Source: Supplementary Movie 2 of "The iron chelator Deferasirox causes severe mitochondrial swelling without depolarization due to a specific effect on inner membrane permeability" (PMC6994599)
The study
DFX is given to patients with iron overload and can damage organs, especially the kidney proximal tubule. The authors use live imaging of a proximal tubule-derived cell line (opossum kidney, OK cells), kidney tissue, mice and artificial lipid vesicles to ask how the drug affects mitochondria.

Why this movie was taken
DFX binds iron very strongly, so iron (III), 200 µM, was added to the medium of DFX-treated cells to complex the drug. The label "Iron" appears in the frame. The cells are most likely OK cells; the movie caption does not name them. Green is a GFP targeted to mitochondria, which shows their shape; some cells have little or no green. Red is TMRM, a dye taken up according to mitochondrial membrane potential, which reports energization. Overlap looks yellow or orange. Single panel, live confocal imaging, one frame per 10 s; the printed clock runs from 0 to about 31 min. Scale bar 10 µm.

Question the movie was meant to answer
What do the shape and energization of mitochondria in DFX-treated cells look like over time, before and after iron is added?

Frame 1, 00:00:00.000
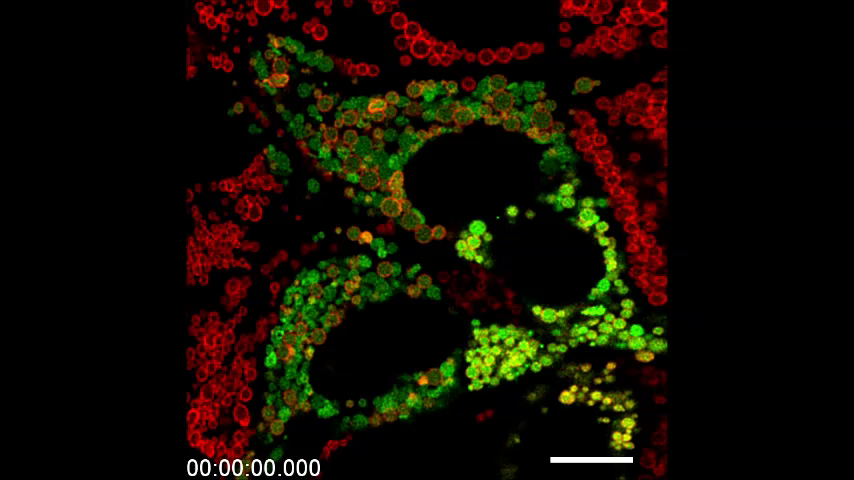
These are most likely kidney proximal tubule (OK) cells, whose transport work depends on ATP from dense mitochondria. In healthy cells of this type, mitochondria are mostly thin threads or rods well under a micrometre wide. Respiration pumps protons out across the inner membrane, and the resulting potential draws in TMRM, while the targeted GFP shows the organelle's shape whether or not it is energized.

Here, under DFX, that architecture is already lost. Nearly all mitochondria are separate spheres, about 1 to 2 µm across, crowded around the dark nuclei. Cells lacking GFP show the same spheres by TMRM alone, so GFP expression is not the cause. Their width suggests swollen matrix rather than fragmentation alone, with TMRM concentrated in rims around dimmer or GFP-filled interiors, probably because the inner membrane and its cristae are pressed outward.

Swelling has not abolished energization, since many spheres still hold TMRM. Energization is uneven, however: in the two large GFP-positive cells, TMRM-rimmed mitochondria sit beside others with GFP but little TMRM, which are probably depolarized. Differing GFP expression complicates comparison between cells.

No iron label is shown yet. Iron should complex free DFX, testing whether the swelling needs the drug's continued presence and can reverse.

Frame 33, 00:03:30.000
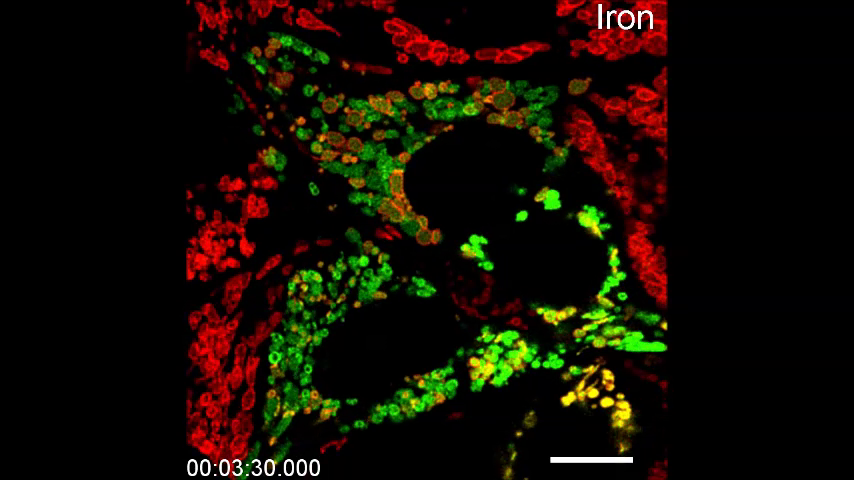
Many mitochondria, chiefly in the GFP-negative cells, are starting to reverse their swelling now that iron has been added, so the swelling apparently depends on free DFX still being present. The iron label appears at 20 s and little changes in the first minute, but between about 1.5 and 3.5 min many spheres in GFP-negative cells narrow and lengthen. Rows of separate spheres become elongated, partly continuous bodies, and a few threads appear in one small GFP-positive cell. DFX-treated cells in the same paper's Movie 1 keep their mitochondrial width for 5 min without iron, so spontaneous recovery is unlikely. This is also too fast for new protein synthesis; probably iron-bound drug leaves the inner membrane, water leaves the matrix, and surplus membrane lets spheres deflate into tubes. Fusion may contribute, but is not resolved here. GFP rings in the lower large cell may be spheres collapsing into cups.

TMRM strengthens and fills in across many GFP-negative cells, consistent with better energization or a more compact inner membrane. The large GFP-positive cells lag: the lower one loses about a quarter of its TMRM relative to GFP by 1.5 min and has only begun to regain it, and in the brightest cell TMRM itself falls by about a fifth, so many mitochondria there are probably depolarizing. Bright GFP and a small change of plane when iron was added limit exact comparison. The largest spheres in the upper cell remain round.

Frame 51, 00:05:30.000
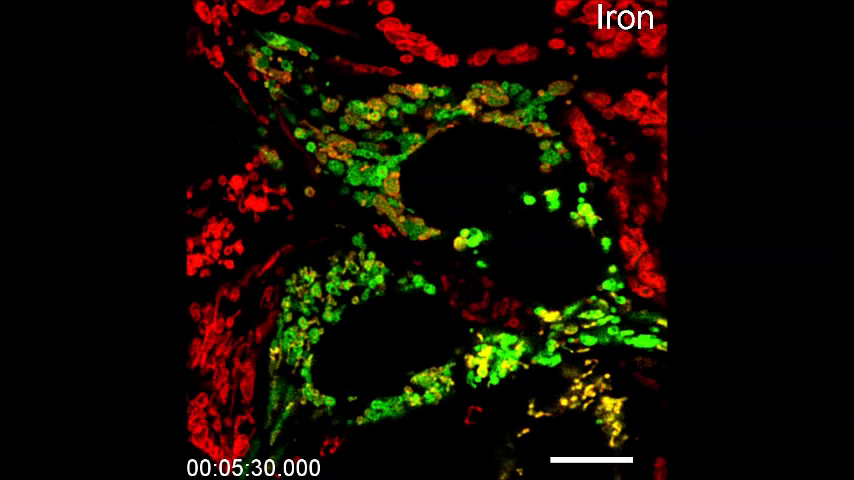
Recovery now extends to mitochondria that had lagged, with shape and energization improving together in many of them. In the upper large cell, the biggest spheres, round at 3.5 min, buckle and lengthen into irregular bodies, and their sharp TMRM rims give way to fuller signal. This probably means the matrix is losing water and the inner membrane is folding inward again. In the lower large cell, many rings shrink to compact beads and short curved rods, more of them carrying TMRM.

The small GFP-positive cell goes furthest: its TMRM-holding spheres become fine threads and small beads within about a minute, and GFP-negative cells beside the lower large cell also gain thinner threads. Motors pulling on slackened membrane could help, though that is a guess.

The brightest GFP cell is the exception: its TMRM bottoms out at about 4.5 to 5.5 min, roughly a quarter below its starting level, before any general gain. Many of its TMRM-poor mitochondria stay round, while some TMRM-rich neighbours send out thin extensions. Reshaping therefore tends to accompany potential, without showing which drives which. Some GFP-negative cells still hold thick, swollen bodies.

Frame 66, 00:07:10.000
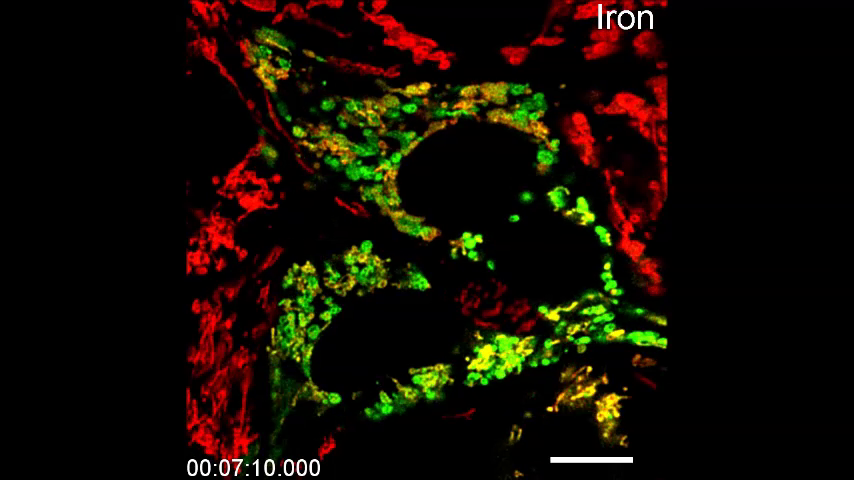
Recovery now spreads through the thick bodies that were still swollen in GFP-negative cells, and local steps are abrupt. Beside the upper large cell, part of a chunky chain becomes a thin thread soon after 6 min, while the adjoining segment stays thick; another GFP-negative cell converts clustered beads into branching threads. Seconds-scale narrowing fits water leaving the matrix plus stretching of slack membrane, perhaps by motors, with fusion possibly linking pieces.

GFP-positive cells increasingly sort into two populations. In the brightest cell, TMRM-rich mitochondria become fine, curved threads, some lying against round, TMRM-poor neighbours; the lower large cell shows a similar mixture. In isolated mitochondria, the proton gradient drives potassium out by K⁺/H⁺ exchange, and water follows, so energized mitochondria may be better able to contract. Depolarized ones may also fuse poorly. Both links are inferred. The small GFP-positive cell holds its threads and loops and gains TMRM relative to GFP, suggesting that energization is sustained or improving.

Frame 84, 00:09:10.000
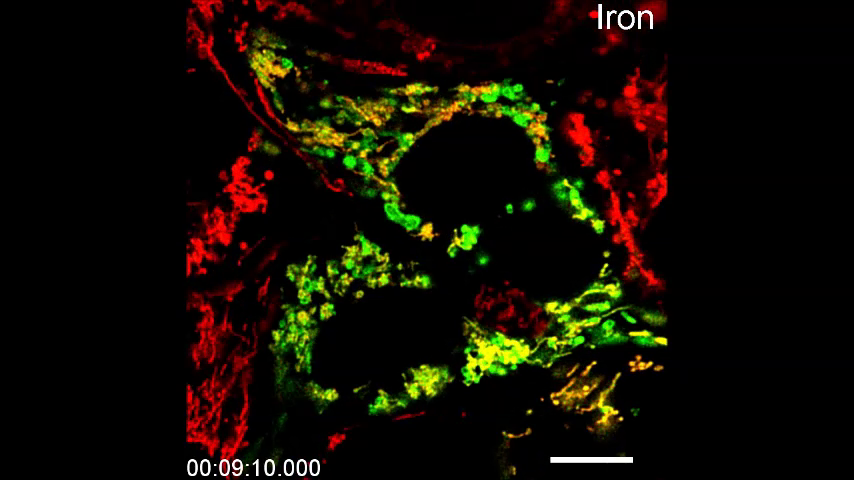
Recovery continues but now visibly splits: most mitochondria keep remodelling, while some lose potential. In the upper large cell, TMRM-rich mitochondria line up into longer threads beside the nucleus. The brightest GFP cell draws out a long, thin mitochondrion, and the small GFP-positive cell opens loops into straighter threads. Along parts of the nuclear edge of the upper cell, however, several large bodies lose up to about 40% of their TMRM relative to GFP between about 7.2 and 8.7 min and stay thick or round, so depolarization can follow initial recovery.

In the same minutes, the GFP-negative cell above the upper cell apparently depolarizes as a whole. Its bright, thick mitochondria disappear within about 30 s around 8 min, while previously dark cytoplasm fills with diffuse TMRM that outlines the nucleus, peaks at about 8.3 min and is already fading. In other kidney tubule mitochondria swollen by a membrane-active drug, depolarization likewise moves TMRM into the cytosol (PMC5880956). Residual uncoupling or permeability transition could cause it. A change of depth is less likely, since adjoining cells stay sharp, but without GFP it is not excluded.

The neighbour beside the upper cell forms branches and threads while hazier TMRM appears around them, so reshaping does not guarantee stable energization.

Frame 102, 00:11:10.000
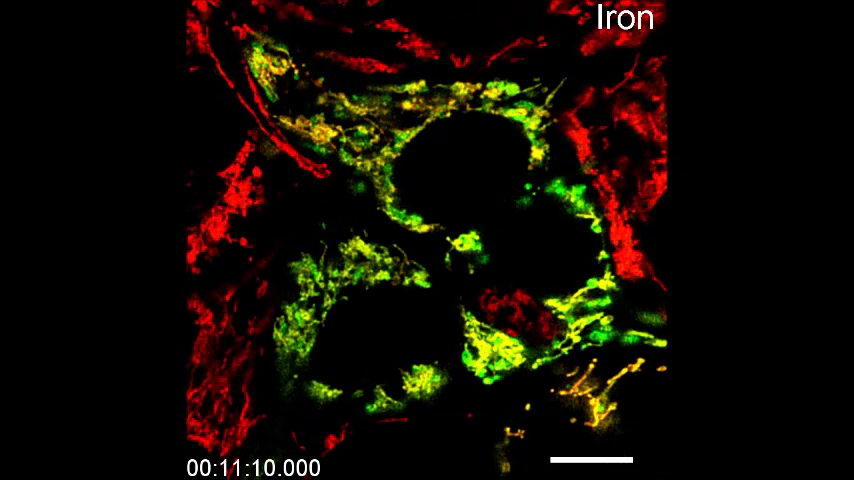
Mitochondria that had lagged or lost potential are now regaining it, so the split noted at 9 min was at least partly temporary. Along the nuclear edge of the upper large cell, thick bodies start to regain TMRM soon after 9.5 min, stay thick until about 10.5 min, then narrow over the next 40 s. Those nearest the brightest cell still have only about two thirds of the TMRM relative to GFP seen in the rest of the cell, so re-energization is gradual and appears to begin before contraction. Probably restored proton pumping powers cation export and water follows, though shrinkage also concentrates the dye.

In the lower large cell and the brightest GFP cell, beads and rings give way to tangled threads and loops, largely by about 10 min, and more of them carry TMRM. In the small GFP-positive cell, two neighbouring pieces now form one apparent branched thread, suggesting fusion, but contact alone could look the same.

The GFP-negative cell above the upper cell loses its cytosolic haze by about 9.5 min, then regains TMRM-bright beads and, by 11 min, threads. That order fits a transient depolarization followed by dye leaving the cell and fresh uptake, so the collapse was not irreversible. The beads return thinner than the bodies that vanished. Some round, TMRM-poor mitochondria still remain in the brightest cell.

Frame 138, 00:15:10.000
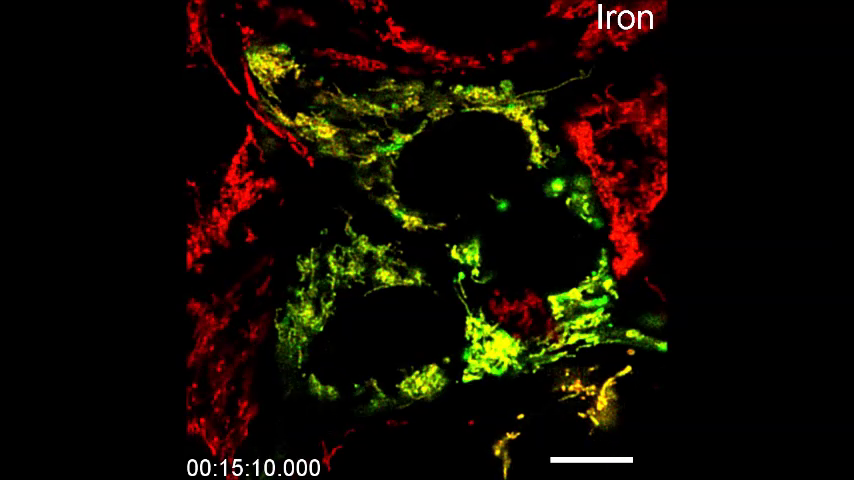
Recovery has slowed from abrupt deflation to gradual lengthening and network building, as expected if most surplus matrix water has already left. The upper large cell's mitochondria become finer and more evenly TMRM-loaded. From its nuclear edge one thread reaches about 8 µm within a minute, by about 12 min, then largely holds its length while its tip wavers. The brightest cell sends a slower thread from its dense cluster toward a separate group beside the nucleus. Such directed growth suggests microtubule motors pulling on tubes, though the cytoskeleton is not labelled.

Within the brightest cell, many round bodies give way to packed tubules that hold TMRM, but a few TMRM-poor spheres persist at its far edge. Between the threads below its nucleus, elongated bodies also remain rich in GFP but poor in TMRM. They are about 3 µm long yet still about 1 µm thick, several times wider than the finest threads, so they have lengthened without thinning fully. That agrees with the link between low potential and incomplete contraction.

The GFP-negative cell beside the lower large cell has lost over half of its TMRM since about 4 min, although its mitochondria became threads. The neighbour beside the upper large cell stays bright, which argues against general bleaching and suggests that shape can recover while potential falls, but a local focus shift could mimic depolarization.

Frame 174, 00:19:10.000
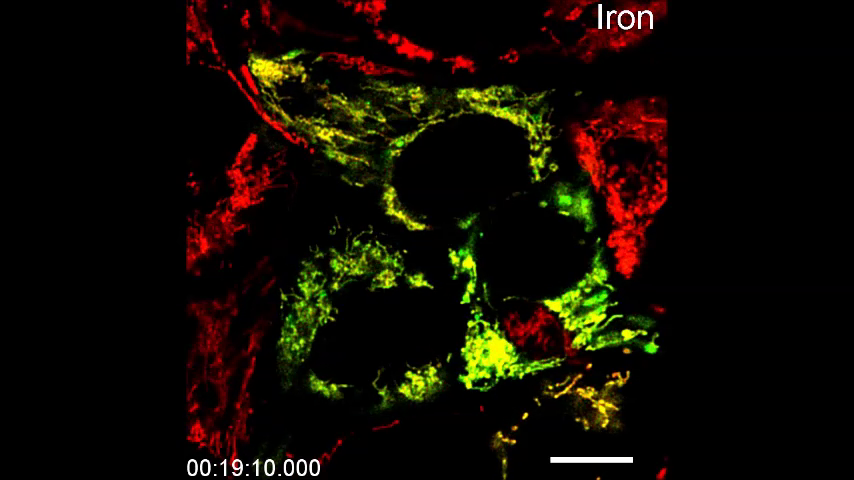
Recovery has passed from deflation to upkeep: narrow mitochondria are now moved, cut or joined while most keep their potential. In the upper large cell, they settle into fine, roughly parallel threads with more even TMRM, and the TMRM-poor patch along the nucleus shrinks to a small remnant. Its longest outward thread still reaches out at about 17.5 min, then bends, shortens and is nearly gone, so such extensions are not permanent; retraction, division or leaving the focal plane could explain it.

In the brightest cell, the thread from the dense cluster breaks into beads by 16.5 min, while the group beside the nucleus later stretches toward that cluster. From about 18.5 min a second thin mitochondrion runs from the cluster along the nuclear edge. This probably reflects motor transport and perhaps fission, since TMRM persists and there is no return to swelling. A TMRM-poor remnant stays at the far edge, and thick, GFP-rich, TMRM-poor bodies persist below the nucleus, so some mitochondria apparently remain poorly energized.

The GFP-negative cell beside the lower large cell stays dim but shows fine threads, so it has kept some potential.

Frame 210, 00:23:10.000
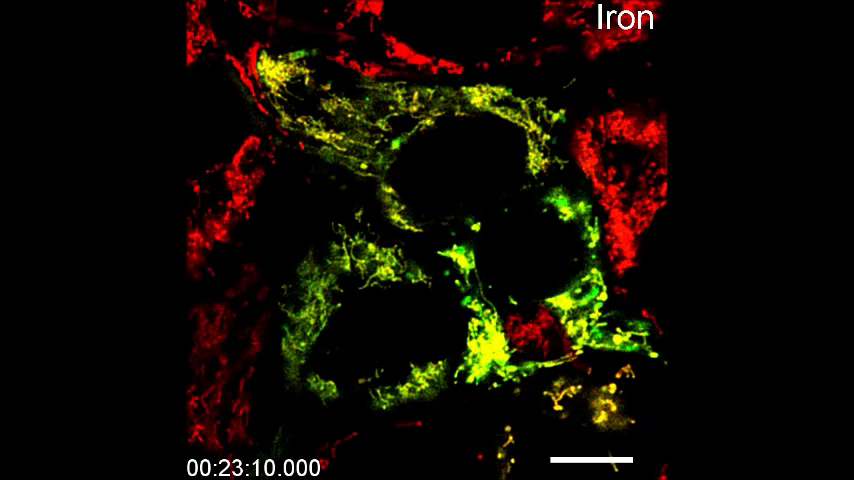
Recovered mitochondria keep rearranging within a largely stable, energized population, and the brightest cell builds a bridge across itself. A thin mitochondrion lengthens along the nucleus from the dense cluster, wavers, then spans the gap to the group beside the nucleus by about 22.5 min and still does at 23 min. Microtubule motors probably pull it out; whether it fuses with that group cannot be told without watching matrix contents mix.

The TMRM-poor remnant at this cell's far edge shrinks and gains TMRM, so that late straggler can still recover. Hazy GFP beside the upper side of the nucleus resolves into TMRM-bearing beads and rods, though a focus shift could contribute. The thick, GFP-rich, TMRM-poor bodies below the nucleus remain. The GFP-negative cell beside the lower large cell also keeps losing TMRM, to about a third of its early level, so not every cell holds a steady potential, unless that cell is drifting out of focus.

In the small GFP-positive cell, branched threads become shorter and more knobbed after about 22 min while holding TMRM. Fission or local beading is more likely than renewed drug-type swelling, but the frames do not exclude mild reswelling.

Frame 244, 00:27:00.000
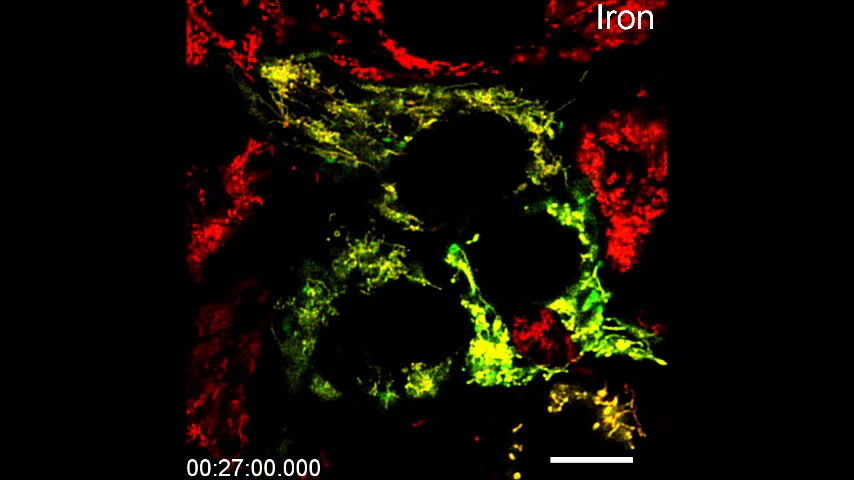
Mitochondrial dynamics now dominate, in a population that mostly stays narrow and energized without visible further need to shed swelling. In the brightest cell, the single bridging thread along the nucleus becomes several roughly parallel strands by about 25.5 min, then a thicker band, probably as motors bring more mitochondria onto the same route. The strand below the small GFP-negative cell shortens by 25 min, then spans the gap again as a thin, beaded thread by about 26 min, so these links come and go.

The small GFP-positive cell extends a curved, TMRM-bearing thread within about a minute, then forms knobbed branches again. This makes the mild reswelling I left open at 23 min less likely than reversible beading, fission or fusion.

Full recovery is still not uniform: a GFP-rich, TMRM-poor patch persists below the brightest cell's nucleus, probably poorly energized, while nearby tubules draw out into TMRM-bearing threads toward the cell tip.

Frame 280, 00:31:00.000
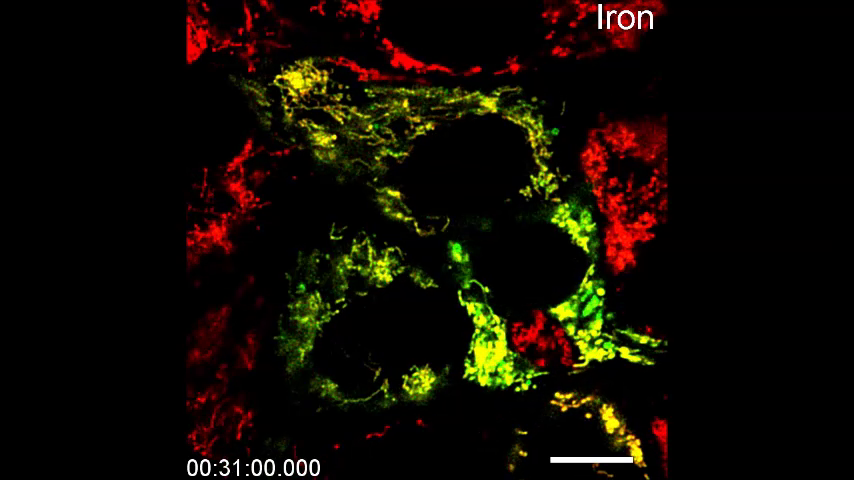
Mitochondria remain narrow and mostly energized more than 25 min after recovery began, while their connections keep turning over. In the brightest cell, the band along the nucleus thins to a single thread by about 28.5 min, then pulls back into a hooked loop on the dense cluster. The strand below the small GFP-negative cell spans its gap until 29 min and opens by about 29.5 min. A thread along the opposite nuclear edge joins two mitochondrial groups from about 28 min, but that link has parted by 31 min. Retraction or fission probably ends these links, though loss of focus could contribute. Meanwhile, the lower large cell gains a long, curved thread.

Late beading in the brightest cell and thicker, knobbed mitochondria in the small GFP-positive cell leave mild local reswelling possible, but TMRM persists and the initial widespread spheres do not return. The thick, GFP-rich, TMRM-poor patch also remains, and the GFP-negative cell beside the lower large cell is down to about 30% of its early TMRM. Overall, DFX-associated swelling appears largely reversible once iron is present, most likely through complexing of the drug, although energization is not fully uniform.

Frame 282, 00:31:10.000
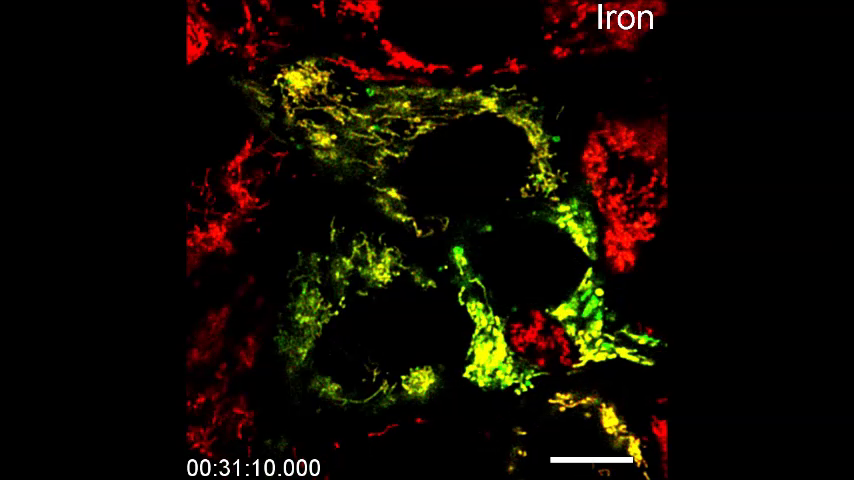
The mitochondria hold their recovered state over these last 10 s, with most still narrow and TMRM-loaded and no return of widespread spheres. Ten seconds is too short to judge a trend, but it is enough for single mitochondria to move or flex.

In the brightest cell, the hooked loop on the dense cluster relaxes into a straighter, thinner thread. The group beside the nucleus now shows a fine tail pointing toward it, so the two nearly meet again. This probably reflects motor pulling and elastic bending of slack tubules along the route used by the earlier bridge. However, hazy GFP nearby sharpens into small spots at the same time, so a slight focus shift may reveal part of the tail, and no fusion can be claimed.

The GFP-rich, TMRM-poor patch below the nucleus persists. Near-complete reversal of swelling therefore still coexists with a few mitochondria that are probably poorly energized.

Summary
Kidney tubule cells rely on mitochondrial ATP. Respiration builds the inner-membrane potential that draws in TMRM, while the targeted GFP shows shape. At 0 min, under DFX, nearly all mitochondria are separate spheres about 1–2 µm wide, probably with swollen matrix. Many hold TMRM, mostly in rims, and others in the GFP-positive cells hold little.

Iron is labelled from 20 s. Spheres in many GFP-negative cells narrow and lengthen between about 1.5 and 3.5 min. The large GFP-positive cells lag and first lose TMRM: the lower one until about 1.5 min, the brightest until about 5 min. By 7 min they mix TMRM-bearing threads with round, TMRM-poor mitochondria. Around 8 min one GFP-negative cell apparently releases its TMRM into the cytosol, then regains it in thinner mitochondria by about 11 min. By 15 min narrow, TMRM-bearing networks dominate. Iron probably complexes free DFX, so the inner membrane stops leaking, water leaves the matrix and slack membrane becomes tubes. From about 15 to 31 min, threads extend, retract, bead and reconnect, with no return of widespread spheres.

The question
In DFX without iron, mitochondria are round, separate and swollen, with uneven but not abolished energization (0 min). After iron, most become narrow rods and threads within minutes, and TMRM fills in more evenly (7, 15 min). This shape holds at 23 and 31 min. Energization mostly holds too, except in a few TMRM-poor mitochondria and one GFP-negative cell whose TMRM falls to about 30% of its early level although its mitochondria are threads.

The movie clearly shows recovery of shape and partly shows recovery of energization, since shrinkage concentrates dye, GFP level varies and focus shifts. The period before iron lasts only about 20 s. In the paper's Movie 1, DFX-treated mitochondria without iron keep their width for 5 min, which argues against spontaneous recovery on that scale. No mock addition is shown, so drug complexing is the likely cause, not a proven one.

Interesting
1. Neighbouring mitochondria in one cell recover at different times, and TMRM-poor ones tend to stay round longer (7 min). Along one nuclear edge, TMRM starts to return before the bodies narrow (9.5–11 min). Respiration may power the K⁺/H⁺ exchange that lets water leave; such exchange is impaired by respiratory inhibitors (PMC5698270). The timing difference is fairly certain, the cause is not. Test: add an uncoupler or block K⁺/H⁺ exchange when iron is added, and track single mitochondria.

2. A GFP-rich, TMRM-poor patch in the brightest cell persists from 9 to 31 min. Its bodies lengthen but stay about 1 µm thick, against about 0.3 µm for the finest threads, which fits incomplete contraction at low potential. The GFP-negative cell that dims shows the opposite, threads with falling TMRM, so shape and potential can also part. Confidence is moderate, because overlapping mitochondria could look thick and focus could dim TMRM. Test: ratiometric potential imaging in z-stacks, oxygen consumption and longer follow-up for mitophagy.

3. Thin mitochondrial bridges form and withdraw in the brightest cell (18–31 min). The authors' Movie 1 reports reduced mitochondrial mobility under DFX, so transport, and perhaps fusion and fission, probably resumes once swelling reverses. Movement is fairly certain, fusion is not. Test: matrix photoactivation for content mixing, nocodazole for microtubules, and Drp1 or mitofusin knockdown.

